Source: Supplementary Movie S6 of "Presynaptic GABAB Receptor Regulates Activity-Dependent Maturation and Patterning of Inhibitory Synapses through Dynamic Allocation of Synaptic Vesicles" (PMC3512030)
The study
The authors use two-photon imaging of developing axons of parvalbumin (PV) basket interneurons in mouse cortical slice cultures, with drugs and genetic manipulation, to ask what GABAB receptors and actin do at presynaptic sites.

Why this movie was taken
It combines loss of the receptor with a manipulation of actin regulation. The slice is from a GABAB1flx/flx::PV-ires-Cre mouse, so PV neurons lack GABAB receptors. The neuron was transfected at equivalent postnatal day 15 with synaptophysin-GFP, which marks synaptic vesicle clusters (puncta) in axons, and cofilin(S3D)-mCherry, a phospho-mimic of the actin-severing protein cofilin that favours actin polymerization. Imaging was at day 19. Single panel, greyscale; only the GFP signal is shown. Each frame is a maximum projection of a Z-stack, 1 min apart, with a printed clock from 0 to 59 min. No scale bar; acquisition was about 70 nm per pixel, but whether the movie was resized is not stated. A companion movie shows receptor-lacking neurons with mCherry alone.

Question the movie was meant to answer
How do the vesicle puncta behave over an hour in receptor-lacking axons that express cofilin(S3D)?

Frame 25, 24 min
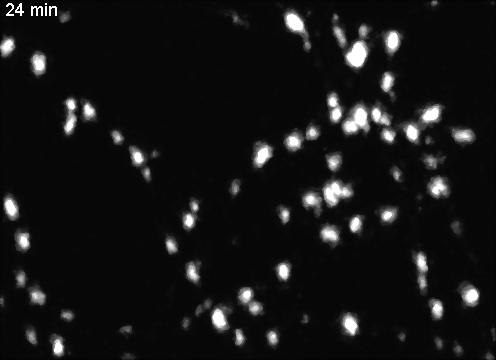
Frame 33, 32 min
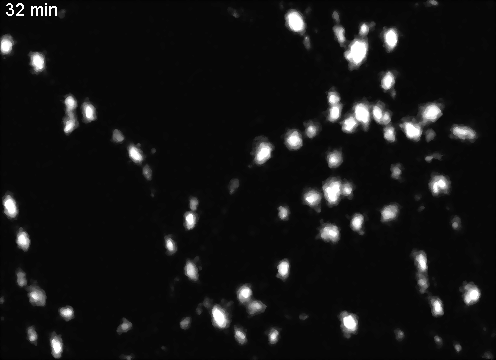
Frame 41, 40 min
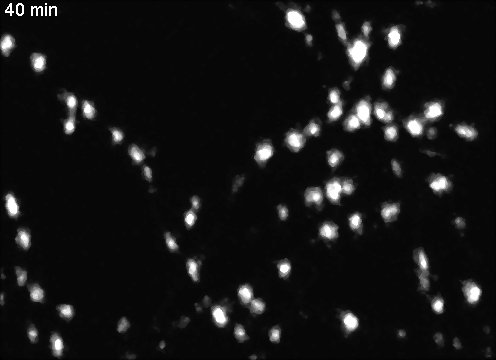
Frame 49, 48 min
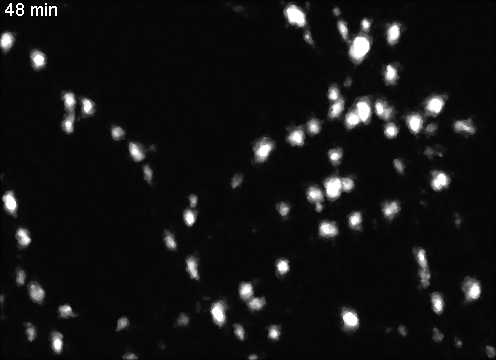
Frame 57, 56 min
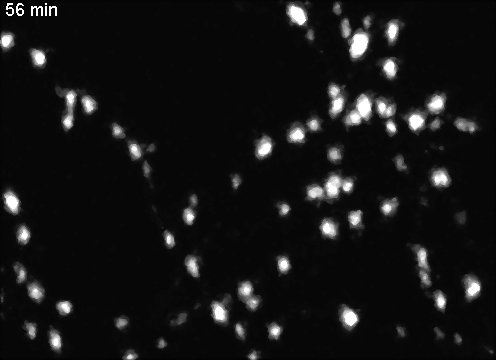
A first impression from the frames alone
A faint satellite site strengthens within about two minutes and keeps its gain. A barely visible spot is present in the first minutes, is weak around 19 to 23 min, roughly doubles at 24 to 25 min and is still present at 59 min. The rise falls between the ten-minute depth steps and lasts across three later ones. Fast gain followed by retention fits capture of a vesicle packet at a weak or nascent release site, perhaps supplied by the bright bouton beside it. The far-right bouton's main loss comes later, so it is not an obvious source for the initial gain.

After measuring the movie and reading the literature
Faint vesicle spot abruptly brightens and stays bright
One weak vesicle cluster beside a large bouton in a receptor-lacking inhibitory axon faded over twenty minutes, brightened several-fold within about two minutes and stayed brighter for the remaining half hour; this is probably a real gain of vesicle material at an already occupied site, a behaviour already described by the paper and others.

Cause and source cannot be tested here: there are only projections, one fluorescent channel and no synaptic markers. What is seen is one spot, the only one of 13 faint sites in this movie with an abrupt, held gain away from a depth step.

The spot sits beside a large bouton. Its signal is moderate in frames 2-6 (2640), fades to 1314 by frames 21-24, then reads 3156 and 5535 in frames 25 and 26. It stays near 5600 to frame 36 and averages 6631 to the end. The fast rise and retention are in the movie; 'barely visible in the first minutes' is not quite right, since the site was occupied, faded, and came back stronger.

Depth is the main danger. The imaged volume shifts near every tenth frame. A patch just below the spot acts as a depth gauge, and it too doubled in frames 24-26, so drift coincided with the rise. The first 20 frames lie at a depth never fully regained, so early and late levels cannot be compared strictly. Frames 21-24 can: the best-matched later frames, judged by five depth-sensitive spots, carry 3.6 to 8.4 times more signal. When the volume stepped back after frame 30 the patch fell more than threefold while the spot held. Halo from the bouton is excluded. Local tilt, or sideways sliding with the spot's 3-5 px shift, is not.

I infer that vesicle material was added at a weak, fluctuating site and retained. Arrival as a packet, the neighbouring bouton as donor, and a nascent release site are untested; the nearest boutons are saturated and no neighbour's changes track the spot. The far-right bouton declines mainly after frame 37, too late for the first gain.

The gain is not shown to belong to this genotype or to cofilin(S3D). The other cofilin(S3D) movie has none in 13 faint sites, with good scan sensitivity there (16 of 18 injected gains found), while wild-type and cofilin(S3A) movies hold loosely comparable gains. Losses are as common as gains in the scan.

Fig 7D shows this field, with the spot visible at 15 and 30 min but unmarked, and the accompanying graph counts only losses. Fig 2 and the text already describe puncta that recur, appear and trade intensity. The nearest paper, PMC4049477, describes minute-scale fluctuation and capture of the same marker in cultured cortical neurons; related behaviour is known in hippocampal inhibitory boutons and vesicle sharing. What remains is one more example, of modest interest.

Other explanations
1. Depth drift as the whole cause (about 0.15). For: coincident brightening of the patch; depth differs between frames 1-20 and later. Against: matched frames and step 30. Local tilt affecting this spot alone is not excluded.
2. Another punctum or axon sliding sideways to the site (about 0.1). For: 3-5 px shift; a second faint punctum ~9 px right fades at frames 22-25, just before the gain. Against: its signal (900 or less, smaller aperture) is far below the ~3300 gain, and it is seen again from frame 26.
3. Halo of the left bouton: rejected.
4. Supply by a particular neighbour: cannot tell. Left and upper boutons are saturated; frame-to-frame changes do not correlate (-0.15 to 0.09). The left bouton dips at frame 25 and recovers, within its usual fluctuation. The far-right bouton falls mainly after frame 37, a poor source for the first rise.
5. A long ON phase of a recurring punctum: compatible with the main explanation.

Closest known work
PMC4049477 (opened, passages; nearest): synaptophysin-GFP at recruitment sites fluctuates within minutes, and single transport vesicles are captured and stabilized. Differs: cultured cortical neurons at neuroligin or neuronal contacts, no cofilin or GABAB change.
PMC3512030 (source, opened): same marker and neuron, recurring, new and reciprocal puncta; no trace of this site and no gain measure in KO+S3D.
PMC3693093 (opened, passages): GABAergic boutons in hippocampal slice culture appear, vanish and reappear at fixed places, with large volume changes; slower sampling, another label.
PMC2908741 (opened, passages): photoswitched vesicle packets leave one bouton and accumulate at others; hippocampal neurons, source tagged.
PMC7578807 (abstract only): axonal vesicle traffic supported by transient actin filaments.
Left as new: only one more example, in KO+S3D.

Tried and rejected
Whole-frame registration left local drift, so bouton-based and block-wise registration were used; one script failed. My first depth match (frames 11-20 with 51-60, using one patch) is withdrawn: other depth-sensitive spots differ. Scan sensitivity by injected gains: this movie 8/15, S2 3/27, S3 22/54, S4 16/18, S5 15/18; gains versus time-reversed losses: 3/2, 3/7, 15/21, 0/0, 14/11. So no excess of gains is shown and S2 and S3 counts are insensitive. By eye, several S3 candidates are registration smears and S5 candidates are mostly new, moving or out-of-depth objects (that script stopped before the S2 sheet, but S2 candidates (289,77), material moving along an axon, and (266,94), comparable, were seen). Source correlations found nothing, weakened by saturation.

